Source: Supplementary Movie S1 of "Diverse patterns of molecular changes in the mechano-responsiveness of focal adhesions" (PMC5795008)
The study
The authors image four focal adhesion proteins at once in living REF52 rat embryonic fibroblasts, and ask how single focal adhesions respond when actomyosin contractility is lowered with the ROCK inhibitor Y-27632 (100 µM) and allowed to recover by washing it out.

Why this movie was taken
It follows one cell through two cycles of inhibitor addition and washout. The cell expresses TDmKate2-zyxin, mCitrine-FAK, TDmTFP-vinculin and TDmTagBFP-paxillin, imaged by confocal microscopy. This is a computed compositional image: pixels are clustered by the relative levels of the four proteins, and each colour marks one of seven compositional classes, not one protein or its brightness. The text does not say which colour is which class. Black pixels were excluded as background or low intensity. Single panel; clock (h:min) top left, treatment label top right; one frame every 2 min, 00:00 to 02:36. Scale bar length is not stated for the movie (10 µm in the related figure).

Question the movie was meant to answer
Does the molecular composition of focal adhesions change when ROCK is inhibited and released, and if so where and when?

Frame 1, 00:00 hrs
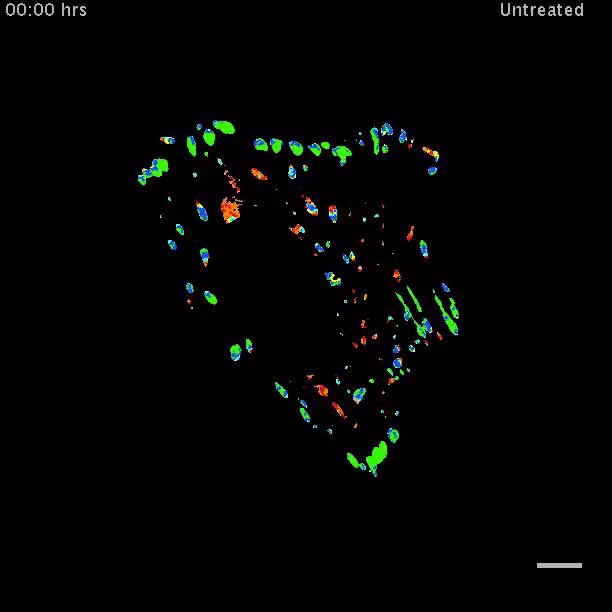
This REF52 fibroblast grips its substrate through focal adhesions, where integrins spanning the membrane link the matrix outside to actin stress fibres inside. Of the four tagged proteins, paxillin and FAK are adaptor and signalling components near the membrane, vinculin reinforces the link to actin, and zyxin sits nearer the actin and is known to be strongly force-dependent. ROCK normally keeps myosin II active, directly and by inhibiting myosin phosphatase, so the stress fibres pull on these sites. Y-27632 will lower that pull, and washout will restore it, testing whether the protein mix follows tension.

Before treatment, the cell is well spread and probably under tension: large adhesions line its margin and cluster at its corners, outlining a roughly triangular cell, and long, narrow ones lie parallel on one flank, as expected where stress fibres pull along a common axis. Composition already varies with place. One class dominates the marginal adhesions, while smaller interior sites more often carry other classes. Single adhesions are also mixed: along one edge, several have a second class concentrated toward their outward end, suggesting internal layering along the pulling axis. The map shows relative proportions, so it cannot tell which protein is enriched or how much is present.

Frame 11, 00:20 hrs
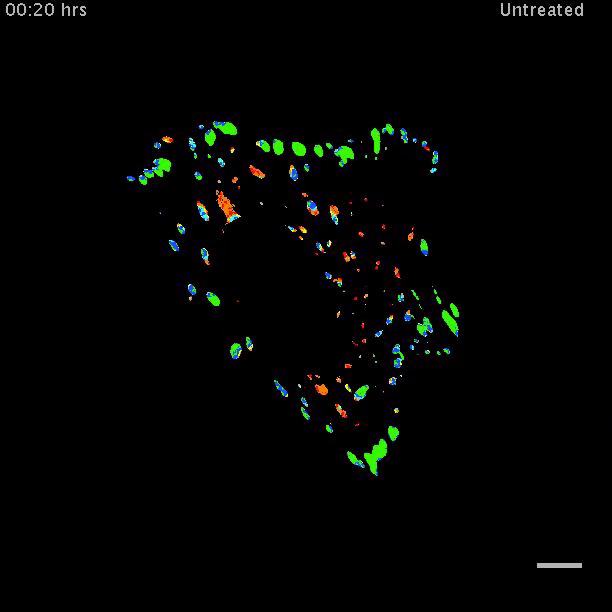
Without any drug, the fibroblast holds its overall grip while remodelling individual adhesions, so this interval shows the baseline turnover against which ROCK inhibition must be judged. Most large marginal adhesions stay in place, probably because stress fibres keep them loaded while their proteins exchange. Composition still drifts: along the straight edge, the second class at the outward ends gradually gives way to the dominant class, so the layering I noted there is not a fixed feature.

The parallel flank adhesions progressively lose their narrow inward tails, while thicker outer bodies remain, suggesting local disassembly or protein falling below the detection cutoff. Near one corner, a marginal adhesion shrinks as its dominant class is replaced, while small sites appear just beyond that corner, perhaps new adhesions under a local protrusion. Interior sites between the cell's middle and the upper corner above the parallel flank drift the other way from the straight edge: the dominant and second classes fall from about 37% to 23% of their area while a class typical of the interior spreads. Local loss of tension or unequal bleaching could do this, and class assignments are less certain at such small, weak sites. Composition can therefore change locally without a drug-induced drop in contractility.

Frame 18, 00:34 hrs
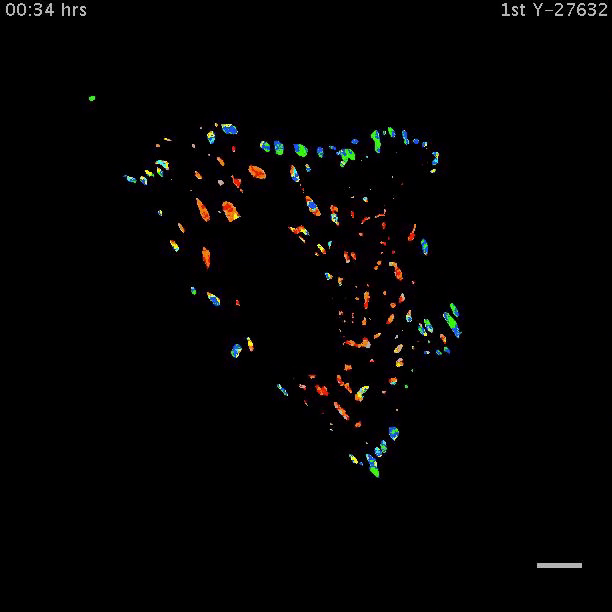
ROCK inhibition is now reaching the adhesions, and their protein mix changes within about two minutes of the label while most keep their positions. Before the label switches at 00:30, the large marginal adhesions are mostly in the dominant class. From 00:28 the area of that class nearly halves by 00:32 and is down about 70% by 00:34, while total adhesion area falls only about 11%, so most adhesions change before they are lost. The second class spreads through many marginal adhesions, and several on the flank opposite the parallel set (simply the flank from here on) pass through mixed states into the class typical of interior sites. This stepwise path suggests graded loss or gain of proteins rather than all-or-none disassembly. In HeLa cells given Y-27632, zyxin leaves adhesions first, then paxillin, then FAK and vinculin (PMC3767655), which makes early zyxin loss a likely contributor here, but the map cannot name the protein.

The response is uneven. The straight edge, the parallel adhesions and the outermost end of the lower corner keep some of the dominant class, perhaps because residual tension persists there, whereas corner clusters shrink and fragment. Interior sites become more numerous, but this increase had begun by 00:28, so the drug cannot explain all of it; new adhesions or pixels crossing the intensity cutoff could contribute.

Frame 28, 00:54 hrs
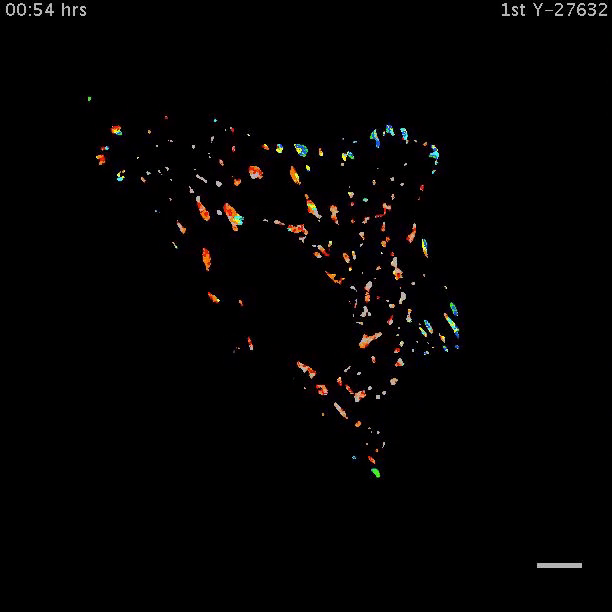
As ROCK inhibition continues, low tension is probably shifting the protein balance step by step, and the sites differ in how far they go as well as in timing. Flank adhesions largely reach the interior class by 00:54, whereas the straight edge, the parallel adhesions opposite the flank and the upper corner on the tip side get only as far as the second and intermediate classes. Interior sites change too: many enter a class that was sparse at 00:34, mostly by 00:44. The straight edge now loses most of its dominant class and about half of its adhesion area, so what I read as residual tension there was mostly a delay. The lower tip adhesion returns to that class after a brief mixed state.

Composition and disassembly are separable. The lower corner cluster dwindles and one flank adhesion disappears, while large flank adhesions already in the interior class persist, one gaining intermediate classes at its inward end. At the other upper corner, away from the tip, old adhesions shrink, and larger sites appear beyond them by 00:54. These are probably new adhesions under a protrusion favoured by weak contractility; REF52 cells are known to extend their edges under Y-27632 (PMC4766498), though the membrane is not visible here.

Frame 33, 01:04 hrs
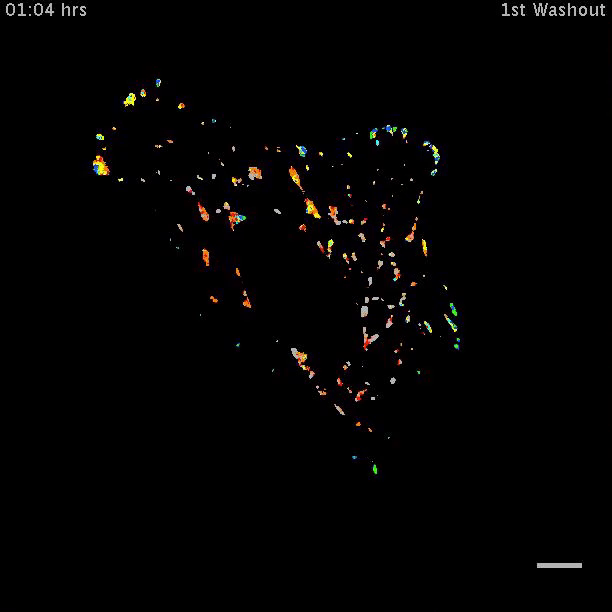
Contractility is probably beginning to recover as Y-27632 leaves, and the youngest and outermost adhesions respond first. At the corner where new sites appeared during inhibition, small marginal adhesions were still multiplying before the washout label appears at 01:00. Around the switch they leave the interior class for an intermediate one, and by 01:04 one has grown markedly, with patches of the second class. Renewed myosin pull on a still-spread protrusion would favour this maturation. On the side opposite the flank, the cell's outer cluster, the former parallel adhesions, regains some of the dominant class, from less than a tenth to about a quarter of its area, so composition starts to reverse within about four minutes even as that cluster is still losing area.

Older flank adhesions lag: most keep the interior class and some shrink. The row along the straight edge roughly halves again. Many interior sites fade or vanish between 01:00 and 01:02, while elongated sites appear along the concave edge. Rising tension may be redistributing adhesion proteins toward the margin, although a focus shift during medium exchange could contribute to so sudden a change.

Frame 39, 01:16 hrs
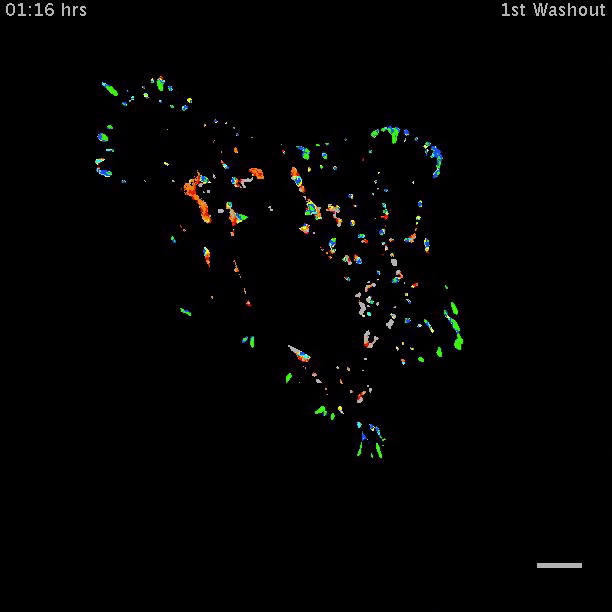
With Y-27632 washed out, the fibroblast is probably regaining myosin pull, and its adhesions recover by two routes. Existing marginal sites are re-sorted: at both upper corners, intermediate classes give way to the second class and then, at many sites, the dominant class, roughly reversing the order seen during inhibition. Elsewhere, the cell builds a new grip. Small adhesions appear beyond the old flank row and at the lower tip from about 01:06, and one appears farther out at the upper corner away from the tip at 01:12; they enlarge and are mostly in the dominant class by 01:16. Those near the lower tip are largely dominant-class once large enough to judge, while some on the flank and the one at that corner begin in the second class, so new sites probably take the same last step as recovering ones, at different speeds.

Interior sites between the cell's middle and the tip-side upper corner turn back too, the dominant and second classes rising from about 2% to 22% of their area, while sites nearer the lower tip do not. Older flank adhesions mostly keep the interior class, and some thin, but a few gain second- or dominant-class patches. Between 01:10 and 01:14, one old adhesion gains a broad, irregular interior-class patch; this may be a membrane fold or ruffle rather than adhesion growth.

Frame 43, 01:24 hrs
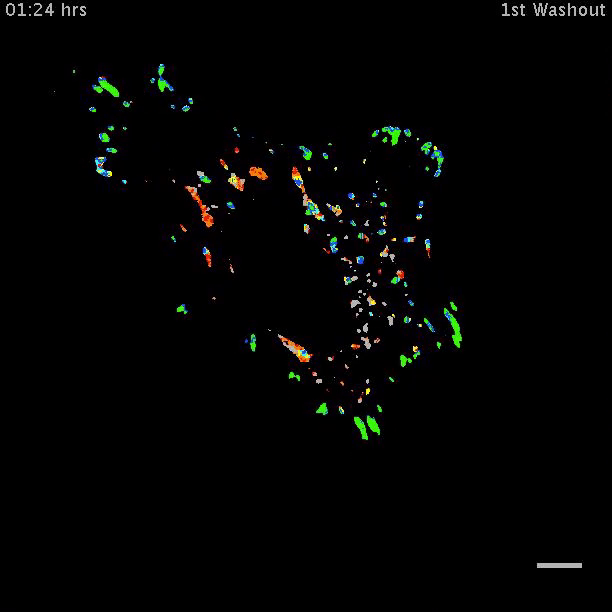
Recovered contractility is probably now consolidating the grip: marginal adhesions enlarge and align while the old inner set is dismantled. At the lower tip, narrow outermost adhesions recede as second-class sites just inside them lengthen. By 01:20 these form two thick parallel adhesions, almost wholly dominant-class by 01:24, with their outer ends farther back than the former tip. Inward growth under stress-fibre pull as the tip retracts would explain this, though sliding is possible. On the opposite side, the outer cluster consolidates into one elongated dominant-class adhesion. At the upper corners this class spreads further, still mixed with the second class, but the straight edge between them is not rebuilt and keeps only about a fifth of its original adhesion area.

Old flank adhesions diverge. One that had gained a dominant-class patch breaks down to a remnant, so compositional recovery does not guarantee survival; another broadens abruptly by 01:18, yet mainly in the interior class. The irregular patch I noted narrows to a strip by 01:18, which fits a transient membrane fold better than adhesion growth. Interior sites below the tip-side upper corner now have about a third of their area back in the dominant and second classes, close to their share at 00:00, while those farther toward the lower tip keep the class they gained during inhibition, so interior recovery is regional.

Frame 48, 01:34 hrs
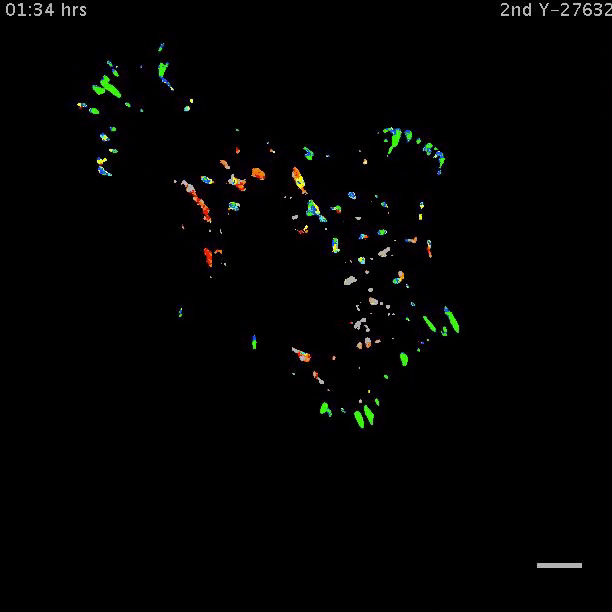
The fibroblast finishes consolidating its grip before ROCK inhibition returns, and the second dose first shows at its weaker adhesions. Up to 01:30, probably under restored myosin pull, the adhesions on the side opposite the old flank become almost wholly dominant-class, while the lower-tip pair stays in that class and its outer ends continue to recede. Old flank adhesions do not share this recovery: the lowest loses much of its length by 01:28, and another drops its second-class patch and becomes interior-class.

The Y-27632 label returns at 01:32. By 01:34 small sites at the upper corner away from the tip, along with a few elsewhere, move from the second class toward an intermediate one, and small sites appear farther out there, perhaps under a new protrusion. Large marginal adhesions still hold the dominant class. In the two minutes after the label that class loses about 14% of its area, against about 38% over the same two minutes of the first dose, and total adhesion area now falls by the same 14%, so the early response is milder in composition and shows more as loss; residual tension or slower drug arrival could contribute. Many tiny central sites disappear at 01:34, but a focus shift during medium exchange could contribute, as at 01:02.

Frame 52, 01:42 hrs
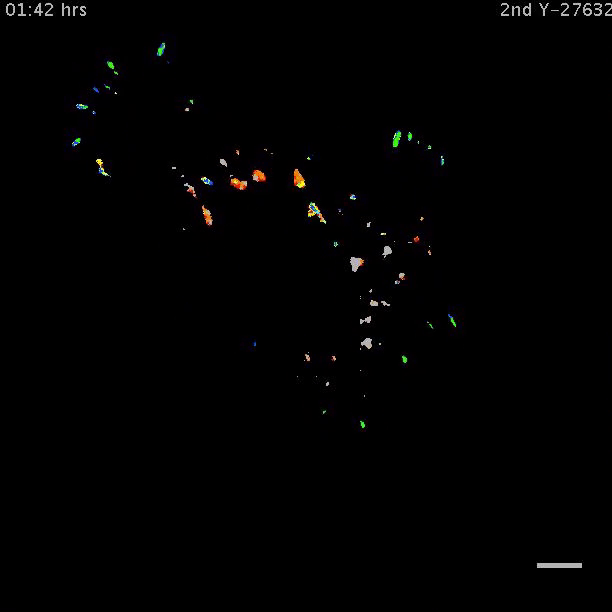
The second ROCK inhibition is now dismantling the grip, and marginal adhesions are shrinking faster than they change composition. The lower-tip pair dwindles to one remnant near its former outer end, and adhesions on the side opposite the old flank thin or shorten, yet what survives is still mostly dominant-class. This reverses the first dose, when class changed before most adhesions shrank. Loss of all four proteins in near proportion would explain it, although dimming from bleaching or focus could also push pixels below the cutoff.

Away from the margin, composition does shift. One mixed inner adhesion gives up its dominant class for intermediates, while many small mixed central sites vanish and the remaining central sites converge on a single class. Old flank adhesions fragment, and one is gone by 01:42.

Loss is not universal: at the upper corner away from the tip, the old cluster collapses while sites farther out grow or appear, probably under a protrusion that weak contractility favours.

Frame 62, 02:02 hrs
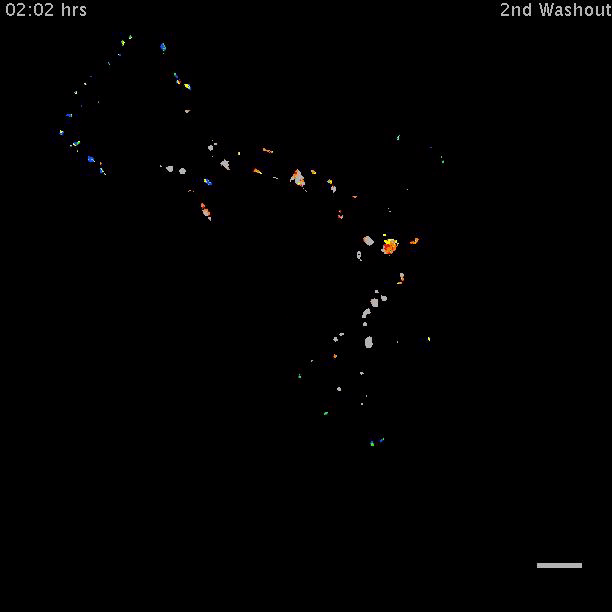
The fibroblast loses most of its remaining large adhesions under the second ROCK inhibition, and survivors now change composition too. At the upper corner on the tip side, the largest marginal adhesion stays mostly dominant-class until 01:48, then passes through the second class to an intermediate as it thins, and is a remnant by 02:02. My contrast with the first dose was therefore partly a matter of delay. In the inner row behind the edge between the upper corners, two interior-class adhesions and a mixed neighbour largely disappear between 01:48 and 01:52, while another persists but shifts toward the central-site class.

Meanwhile, the upper corner away from the tip builds an outward-moving arc of small second- and intermediate-class sites, probably nascent adhesions under a protrusion with too little tension to mature them. The lower tip also gains a few small sites beyond its last remnant from about 01:50, a modest re-extension. Many rounded central sites barely change, so some may not be tension-bearing adhesions.

Washout is now labelled, but dominant-class recovery is not yet visible. An irregular mixed patch newly present at 02:02 could be a ruffle.

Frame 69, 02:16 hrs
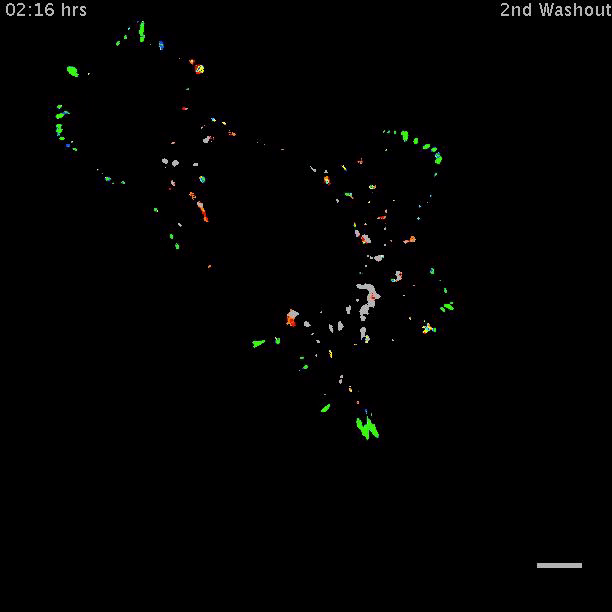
The fibroblast is rebuilding its grip mainly at its margin, probably as myosin pull returns, after a low point at about 02:04–02:06, when total adhesion area was roughly a sixth of that at 01:30 and few peripheral adhesions remained detectable. A focus shift during medium exchange may have deepened that low. By 02:08 small marginal sites reappear, mostly in the second class or mixed with the dominant one. By 02:12 many are dominant-class, and the lower-tip pair then thickens and lengthens inward, as expected of adhesions maturing under load.

At the upper corner away from the tip, sites follow the same order, and a new arc at the tip-side corner is mostly dominant-class by 02:16, so many new sites pass briefly through the second class.

Interior sites return over the same minutes, but mainly in interior or intermediate classes, and the rounded central sites keep theirs as several merge into a larger patch, so recovery of composition again favours the margin. The irregular patch breaks up by 02:06, supporting a ruffle.

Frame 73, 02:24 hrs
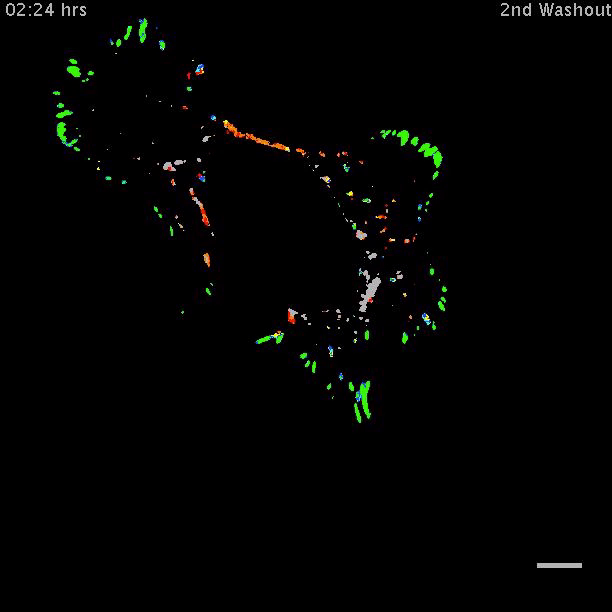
The fibroblast is strengthening its anchored corners, probably as myosin pull keeps recovering. At the tip-side upper corner, the new arc's small sites thicken into nearly uniform dominant-class adhesions, and similar sites enlarge around the opposite corner. The lower-tip pair separates and extends inward, with second-class patches at the inner ends largely giving way to the dominant class, while the outer ends recede from about 02:18. Inward assembly with outer disassembly would explain this better than simple shrinkage, though sliding may contribute.

The edge between the upper corners behaves differently: from 02:18 to 02:22 a continuous band forms along it, in interior and intermediate classes. It is probably not one giant adhesion; a contractile actin bundle or a thickened, folded edge is likelier. I should therefore narrow my claim that recovery favours the margin: it favours anchored corners, not concave edges.

A few inner sites now step from intermediates toward the second or dominant class, while several rounded central sites dwindle by 02:24.

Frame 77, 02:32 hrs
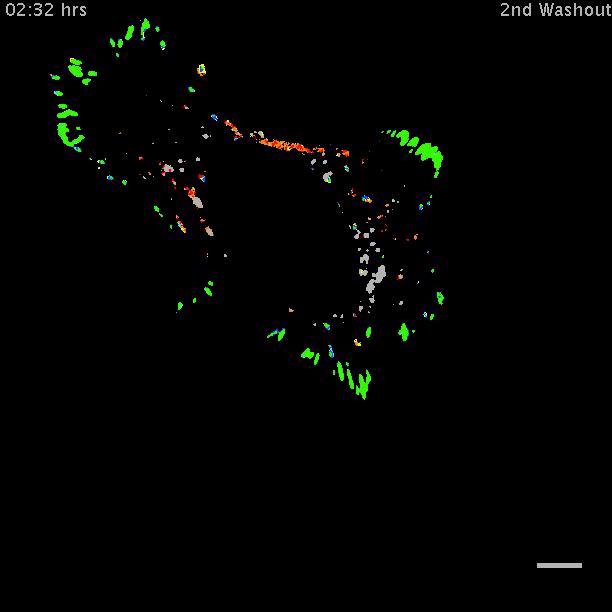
The fibroblast concentrates its grip into fewer, larger adhesions, probably as stress fibres keep tightening. At the tip-side upper corner, the arc thickens and its sites partly merge; around the opposite corner, several enlarge, all nearly uniform in the dominant class. At the lower tip, the narrow outermost adhesion disappears by 02:26 and the remaining outer ends keep receding, while two adhesions just beside them lengthen in parallel. This repeats the first recovery (01:20–01:24) and fits load moving to fresh adhesions as the tip retracts.

Sites in the interior and intermediate classes are being lost: one inner site above the lower tip and another on the old flank side dwindle to specks, and an elongated structure there fragments while shifting partly to the central-site class. The band between the upper corners breaks up at one end and extends at the other, better suiting a mobile actin bundle or folded edge than a fixed adhesion. The large central patch shrinks without changing class, but more small rounded sites of the same class appear beside it, so the cell's middle as a whole does not follow the recovery at the margin.

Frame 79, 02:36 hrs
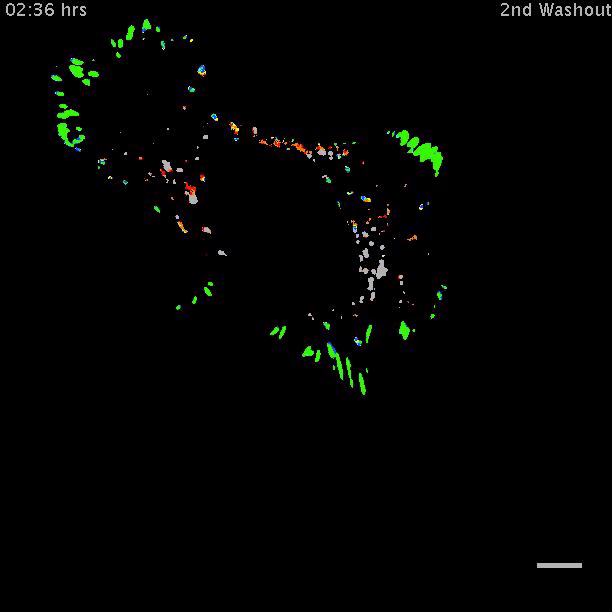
Contractile recovery is probably still reinforcing the fibroblast's anchored corners, where adhesions remain almost wholly dominant-class. At the lower tip, the branched outermost adhesion loses its side arm and narrows to one streak as the tip retracts, while a thin, mostly second-class site just inside it thickens and becomes largely dominant-class by 02:36, with the second class left along its inner end. A neighbouring inner site and one beside the opposite upper corner shift from intermediate classes toward the second class, retracing the recovery sequence. Turnover continues even so: one small adhesion on the side opposite the old flank shrinks and gains second-class pixels.

The band between the upper corners breaks into fragments, so it was transient, which fits a fold or loose actin bundle better than a stable adhesion. Central sites keep their own class.

Across both cycles, adhesion composition shifts with ROCK inhibition and largely reverses at the margin, but often through turnover and new assembly rather than restoration of the original adhesions.

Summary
This REF52 fibroblast holds its substrate through adhesions linking integrins to stress fibres, and ROCK-driven myosin pull probably sets both their protein mix and their survival. Before treatment, one class dominates the large marginal adhesions, although individual sites drift even without drug, interior ones most (00:00–00:28). Within two minutes of the first Y-27632 label (00:30), marginal adhesions pass into the second and then intermediate classes, and by 00:54 the old flank carries the interior class. Washout (01:00) reverses this at the corners and tip, partly by re-sorting existing sites and partly by building new ones; many interior sites toward the tip-side corner recover too, while most old flank adhesions stay altered or disassemble and the straight-edge row is not rebuilt. The second dose (01:32) shrinks adhesions before many change class, leaving few peripheral ones around 02:06. After the second washout, new marginal sites appear, many first in the second class, and mature into dominant-class adhesions by 02:16–02:36. Meanwhile one corner advances and the lower tip retracts, so the cell regains its adhesion composition at the margin but not its original layout.

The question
Partly answered. Composition does change: the dominant class makes up about 42% of classified area at 00:00, under 5% at 00:54, and about a third again by 01:24–01:30. The second cycle repeats the recovery (02:08–02:36), but its inhibition phase is less clear because many adhesions shrink while still dominant-class. Changes begin within about two minutes of the first label and vary by site: the flank shifts furthest, the straight edge, the tip-side corner and the outer cluster opposite the flank stop at second and intermediate classes, and interior sites toward the tip-side corner recover after the first washout but hardly after the second, while those nearer the lower tip do not recover. In the four companion cells given the same regime (Movies S2–S5), the class displayed the same way also falls and returns in both cycles. The movie cannot name the proteins involved, since classes are undefined here. No cell was untreated or vehicle-treated throughout, there is no tension readout, and turnover, focus and bleaching complicate the comparison.

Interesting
1. The upper corner away from the tip advances late in the first dose and keeps gaining ground through both washouts and the second dose, while the tip retracts by about one scale-bar length in each recovery and re-extends slightly under the second dose. REF52 edges are known to protrude during a Y-27632 pulse and retract at once on washout (PMC4766498); the tip partly fits that, the corner does not. One pulse may have set a polarity that contractility then sustained. The displacement is clear, the cause uncertain; membrane and Rac imaging with single and vehicle pulses would test it.

2. A class scarcely present at 00:00 spreads among central sites during the first dose and persists through both washouts. In HeLa cells, Y-27632 induces dot-like central adhesions rich in ILK and kindlin-2, with little paxillin and no detectable zyxin, vinculin or FAK (PMC3767655), so these could be related, or be fibrillar adhesions, non-adhesive protein pools, or an effect of unequal bleaching. I am confident of the persistence, not the identity; ILK, tensin and active-integrin staining, TIRF and an untreated time course would separate these.

3. Marginal adhesions mostly change class before shrinking in the first dose, but many shrink first in the second: in the first 12 minutes after each label the cell keeps about 95% of its adhesion area, then about a third. Bleaching alone cannot explain this, because area rises again to about four fifths of its 01:24 value by 02:32; focus could contribute. The four companion cells do not consistently lose more area in the second dose, so weaker rebuilt adhesions are not a general rule. Tracking adhesion age and focus in more cells would test what differs here.

